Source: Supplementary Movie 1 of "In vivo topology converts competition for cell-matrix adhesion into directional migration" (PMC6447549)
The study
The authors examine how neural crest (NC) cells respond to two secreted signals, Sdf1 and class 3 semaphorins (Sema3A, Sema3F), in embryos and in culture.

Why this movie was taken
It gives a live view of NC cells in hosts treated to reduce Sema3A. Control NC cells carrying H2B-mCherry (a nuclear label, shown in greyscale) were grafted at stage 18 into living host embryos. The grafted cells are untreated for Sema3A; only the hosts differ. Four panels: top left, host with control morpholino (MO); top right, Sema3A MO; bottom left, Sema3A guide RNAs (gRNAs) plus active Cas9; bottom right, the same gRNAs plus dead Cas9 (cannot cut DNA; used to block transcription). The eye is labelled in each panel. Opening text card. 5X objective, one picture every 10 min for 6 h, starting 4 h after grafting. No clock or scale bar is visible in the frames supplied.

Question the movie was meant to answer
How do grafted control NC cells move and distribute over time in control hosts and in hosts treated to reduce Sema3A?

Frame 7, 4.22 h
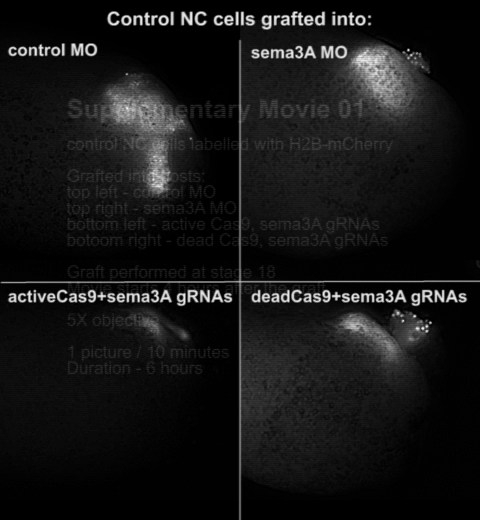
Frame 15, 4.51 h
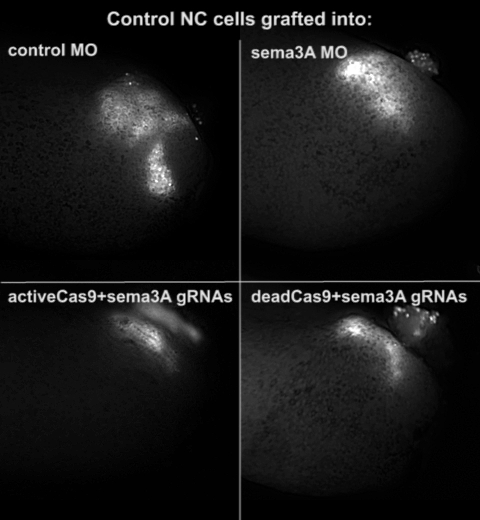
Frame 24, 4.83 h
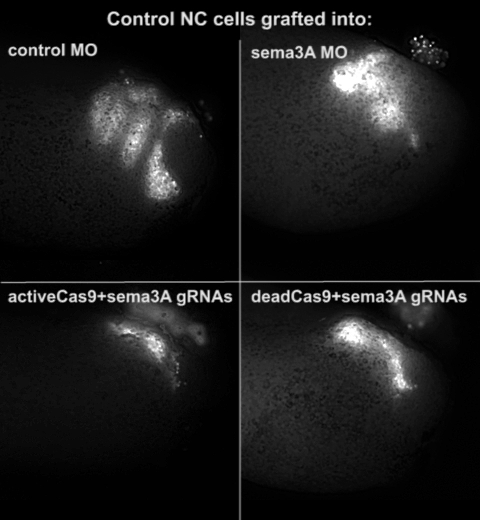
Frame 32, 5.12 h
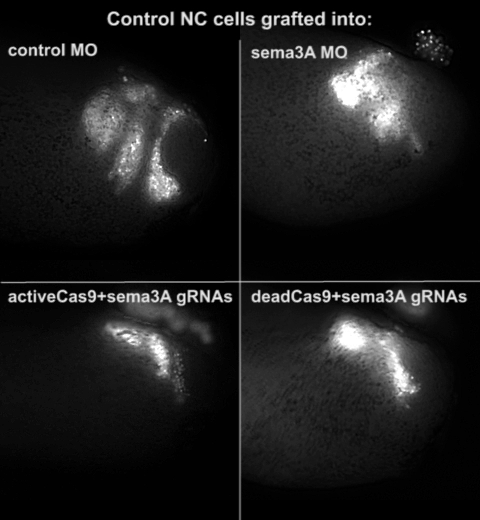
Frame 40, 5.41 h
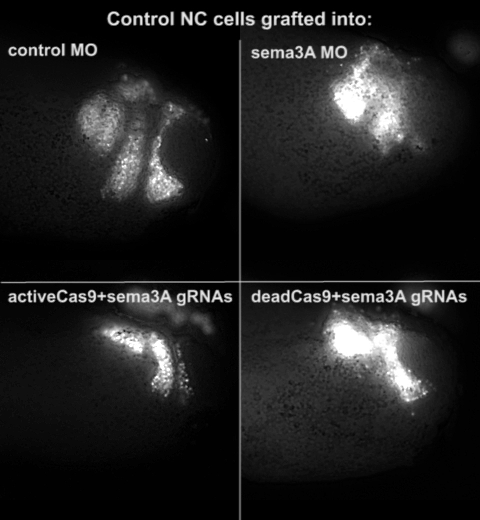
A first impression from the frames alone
Lowering a supposed repellent goes with shorter crest advance, not invasion of crest-free tissue. If Sema3A only fenced the streams, its loss should let untreated crest spread into the gaps. In the frames, crest in all three Sema3A-reduced hosts ends closer to its dorsal origin, stays grouped and does not widely invade neighbouring territory, while control crest ends as three long populations. Because only the hosts were treated, the environment is implicated. Inference: crest may need some inhibitory input to advance, for example to limit over-adhesion or over-spreading driven by Sdf1, so that a balance of signals rather than attraction alone sets migration. Late starts, graft healing and one embryo per condition remain alternatives.

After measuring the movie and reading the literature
Losing a repellent delays frog neural crest
Normal neural crest cells placed in frog embryos with less of the repellent Sema3A start late and reach less far down the face; the source paper already reports this, plots it for 35 embryos and explains it as lost confinement.

Neural crest cells leave the back of the frog head and stream down the face. Sema3A is usually called a fence around these streams, so losing it might let cells spill out. The first reader noticed instead that crest ends short, and proposed that some inhibition is needed for advance.

What cannot be tested here comes first. No Sema3A was added back, cells were not tracked for wandering in the embryo, and adhesion was not measured in Sema3A-reduced hosts. The mechanism is therefore inferred.

The end state is seen in 3 of 3 reduced hosts against one control: fronts finish at about 87, 70 and 81 pixels, against 139. The file repeats one sequence three times, so its loops are not replicates. The replicates are in Figure 2d: by eye, about 19 of 25 reduced hosts lie below every one of 10 controls, and about 6 overlap them.

Two parts of the wording fail. During filming, fronts in reduced hosts move more (about 42 to 61 pixels) than the control's leading front (about 10), which had nearly arrived beforehand; the control's second stream moves about 30. Skin movement prevents true speeds, but the pattern is a late start and short reach, not arrest. And "does not invade" is not shown: 7 to 21% of labelled pixels are saturated in the reduced panels, label extends dorsally in the morpholino host, and fixed embryos show misplaced crest in about 55 to 68% of Sema3A knockdowns, against 10 to 22% of controls.

The source paper reports delay, shorter streams and reduced distance. Referees asked how losing a repellent could inhibit migration. The authors replied that inhibitors leave cells fewer options and that losing semaphorin opens dorsal routes. Supplementary Figure 2 shows reduced Sema3A in most, not all, CRISPR embryos, and normal crest in Cas9-only and guide-only controls.

Lost confinement is the best-supported explanation, about 0.55. General host delay remains possible, since only two reagent types were used and neither was rescued. Over-adhesion driven by Sdf1 is less likely: crest without Sema3A disperses well on fibronectin, and Sdf1 did not increase spreading. It is not excluded in the embryo. The nearest other paper opened, on Piezo1, links raised Rac1 to shorter streams and already argues for a balance of signals through Rac1.

Neither of the two other movies opened contains a Sema3A-reduced host. The observation is real in part, already published and already explained by its authors; only an untested mechanism is left.

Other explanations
1. Over-adhesion or over-spreading driven by Sdf1 without Sema3A (first reader). Untested in Sema3A-reduced hosts. For: Sdf1 and Sema3A oppose each other on Rac1 and adhesion in culture; Piezo1 loss raises Rac1 and also shortens streams. Against: crest on fibronectin without Sema3A disperses well and Sema3A slows it; Sdf1 did not increase cell spreading; Cxcr4MO cells are rescued by more adhesion or Rac1, although they lack Sdf1 input. Likelihood 0.15.
2. General host delay, or altered placodes, mesoderm or matrix. For: late start, no stage-matching visible in the movie, and no add-back. Against: morpholino and gRNAs agree; Cas9 alone, gRNAs alone and Slug expression look normal. Likelihood 0.2.
3. Graft size, healing and view. For: loose labelled clumps by the graft in 3 of 3 reduced panels; differing tilt and skin movement. Against: 35 grafted hosts and shorter streams in ungrafted fixed embryos. Likelihood 0.1 as the whole cause, but probably part of the difference between these four panels.

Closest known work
PMC6447549 (source, opened): same experiment, result and paradox; explains it by confinement. Nothing in the observation is left as new.
PMC8714065 (Piezo1 and semaphorins, nearest other paper, opened in passages): Piezo1 loss raises Rac1, overrides Sema3A/3F, closes gaps and shortens streams; calls the Sema3A-inhibited phenotype very similar and states a balance through Rac1. Differs: treats the crest, not the host. Left as new: only the untested claim that Sema3A loss alone causes over-adhesion which lower Cxcr4 or adhesion would reverse.
PMC6497294 (stream model, opened in passages): inhibitors needed for streams without a pre-pattern; differs in being mainly a model.
PMC4896058 (Szabo 2016, Versican confinement): not opened; known only through citations.

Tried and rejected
Simple bounding-box segmentation was contaminated by text labels and replaced by two front measures. Speed after skin-drift correction was rejected: skin moves separately from the crest and correlation fell to 0.35. The per-region measure that failed in a check was rerun in a check. Gap scoring was rejected because 7-21% of labelled pixels saturate in the reduced panels. Treating the knockdowns as three independent methods was rejected, since both Cas9 groups share gRNAs. The idea that the authors missed the paradox was rejected.

